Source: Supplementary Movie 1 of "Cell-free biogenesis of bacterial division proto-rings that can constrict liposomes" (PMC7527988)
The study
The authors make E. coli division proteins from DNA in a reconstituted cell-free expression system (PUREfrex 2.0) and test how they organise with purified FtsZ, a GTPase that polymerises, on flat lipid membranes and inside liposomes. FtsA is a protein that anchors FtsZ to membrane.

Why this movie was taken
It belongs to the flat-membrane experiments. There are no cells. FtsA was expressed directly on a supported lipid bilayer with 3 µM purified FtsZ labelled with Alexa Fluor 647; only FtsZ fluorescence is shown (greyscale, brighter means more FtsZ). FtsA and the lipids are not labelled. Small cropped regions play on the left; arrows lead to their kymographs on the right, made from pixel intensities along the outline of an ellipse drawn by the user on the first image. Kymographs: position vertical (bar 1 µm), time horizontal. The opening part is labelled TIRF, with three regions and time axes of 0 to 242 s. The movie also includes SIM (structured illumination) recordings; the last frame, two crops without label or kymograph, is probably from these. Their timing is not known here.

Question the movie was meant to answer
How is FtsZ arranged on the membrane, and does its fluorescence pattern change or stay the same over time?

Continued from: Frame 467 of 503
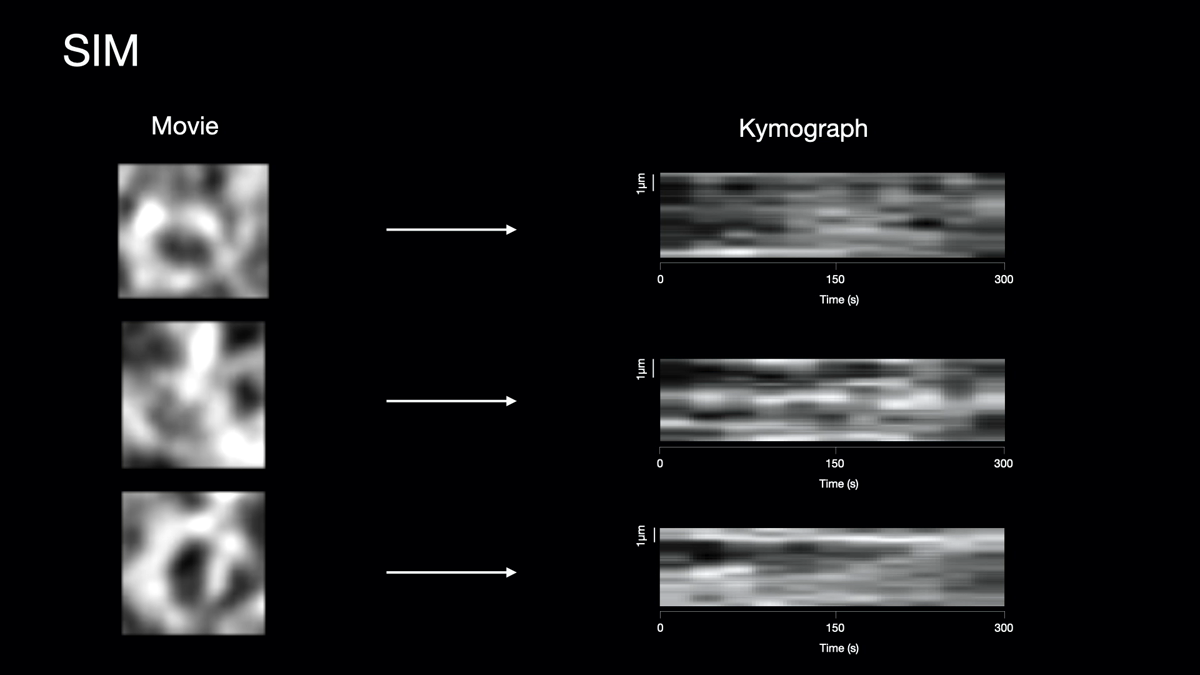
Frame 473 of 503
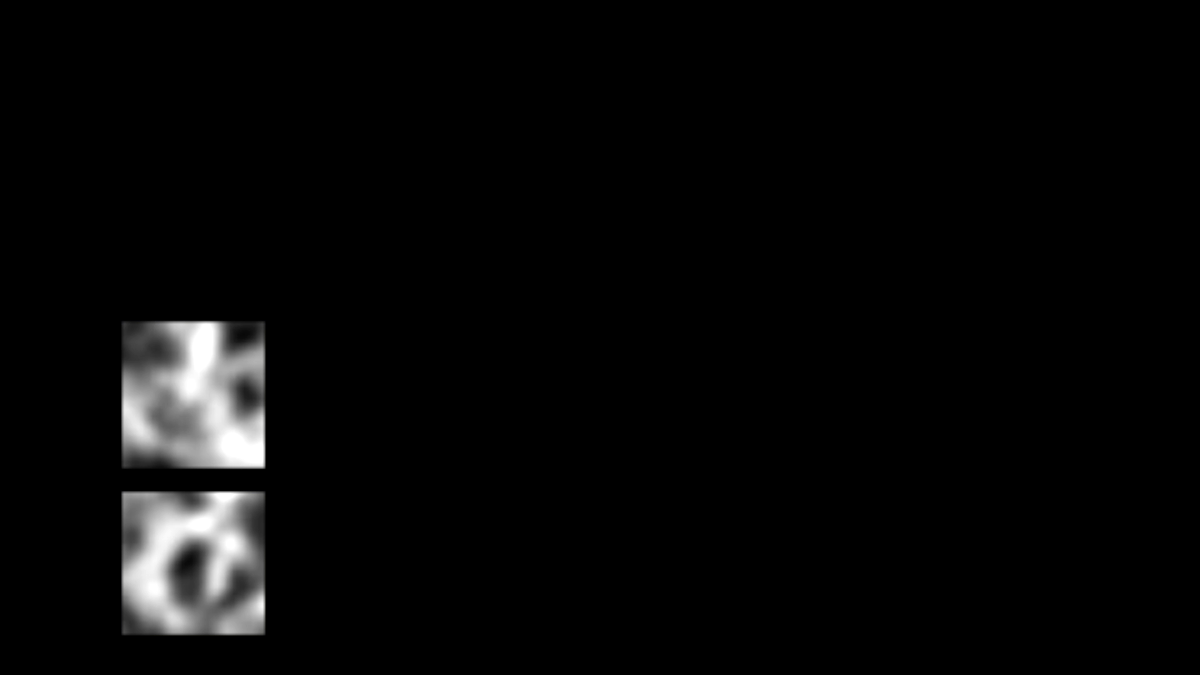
FtsZ shows no visible rearrangement before the recordings end. The middle region keeps its dense band and hazy former centre, and the bottom ring keeps its dark centre with a weak rim below. The top clip and then the kymographs disappear whole, so the playback is ending there and the filaments have not disassembled. Whether the middle ring would have re-formed stays open.

Over 300 s, FtsZ bundles weakened, regrouped and joined neighbours locally, without a sustained diagonal in any kymograph. The order needs care: all three SIM kymographs match their clips only when time is reversed. The traced outlines fit the rings of the first image played, which favours the clip order, but the movie cannot settle it. If the clips run backwards, rings come together from a network instead of breaking into one.

At about 30 nm/s, a dense segment would move roughly 0.9 µm between images 30 s apart, about a fifth of the way around a ring, so slow, coherent treadmilling should have shown as stepped diagonals in either order. Much faster rotation could escape. Each trace also follows a fixed outline, so some fading may be FtsA-anchored filaments shifting sideways off it. A scaffold that remodels in place over minutes fits best, with subunit turnover untested.

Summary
FtsZ polymerises with GTP, and FtsA, made in place by the cell-free system, probably anchors the filaments to the bilayer; FtsA itself is unseen. In the TIRF recordings (0–242 s, one image every 2 s), FtsZ forms patches and rough rings joined into an uneven network. Fluorescence first rises in all three regions together for about 30 s, as a veil that could be unbundled FtsZ or focus. The top ring (about 0.9 µm) weakens but persists throughout. Its bridge to a second loop is lost by about 80 s and re-forms near 160 s. In the middle region a loop opens and its density shifts along a curved band, and the bottom ring opens on one side from about 155 s. In the SIM recordings (300 s, images 30 s apart), FtsZ starts as three closed rings about 1.5 µm across. Their broad rims probably hold many filaments. They then weaken, regroup and join neighbours independently; the middle one ends as a bundle crossing a hazy former centre. Local subunit exchange or sideways regrouping of filaments probably drives this remodelling.

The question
The movie answers it partly. FtsZ is arranged in rings, curved bands and patches linked into a network; SIM shows this most clearly (frames 381 and 415), TIRF less so (frames 61 and 261). The pattern is dynamic but does not visibly circulate: in TIRF it keeps about three-quarters of its likeness over a minute and under half over 220 s, while many sites persist. No kymograph shows sustained diagonals, and traces around the TIRF rims show no rotation beyond chance, although rotation of the whole pattern at about 20 nm/s would have been detected. Four limits remain. The top TIRF kymograph follows an outline crossing its ring, and the nearly identical lower two match neither region shown. The SIM kymographs run in the opposite time order to their clips, so whether rings dissolve or assemble is uncertain. SIM could miss fast rotation, and a stable pattern could hide subunit turnover. The authors also selected the regions.

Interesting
1. Links between FtsZ assemblies break and re-form while the rings stay (top TIRF bridge, frames 105–157 and 209–261; top SIM ring gap, frames 399–407). Filaments may join and leave bundles locally. I am confident of the reshaping, less of the mechanism. Faster imaging with sparsely labelled FtsZ could distinguish sideways movement from assembly.

2. TIRF density fluctuations lean clockwise around each ring, most in the second top loop, but not beyond chance. Related membrane-anchored FtsZ rings rotate clockwise at about 30–34 nm/s (PMC5979038, PMC6016244), so slow, partial treadmilling is possible. Confidence is low. Longer recordings of many rings, or a GTPase-deficient FtsZ as control, would test it.

3. Rings from about 0.9 to 1.6 µm across form without a cell's curvature, so the membrane does not have to impose the ring shape. Filament curvature and bundling may set the size. Confidence is low, with a few chosen rings. Measuring all rings while varying FtsA, FtsZ or GTP hydrolysis would test it.

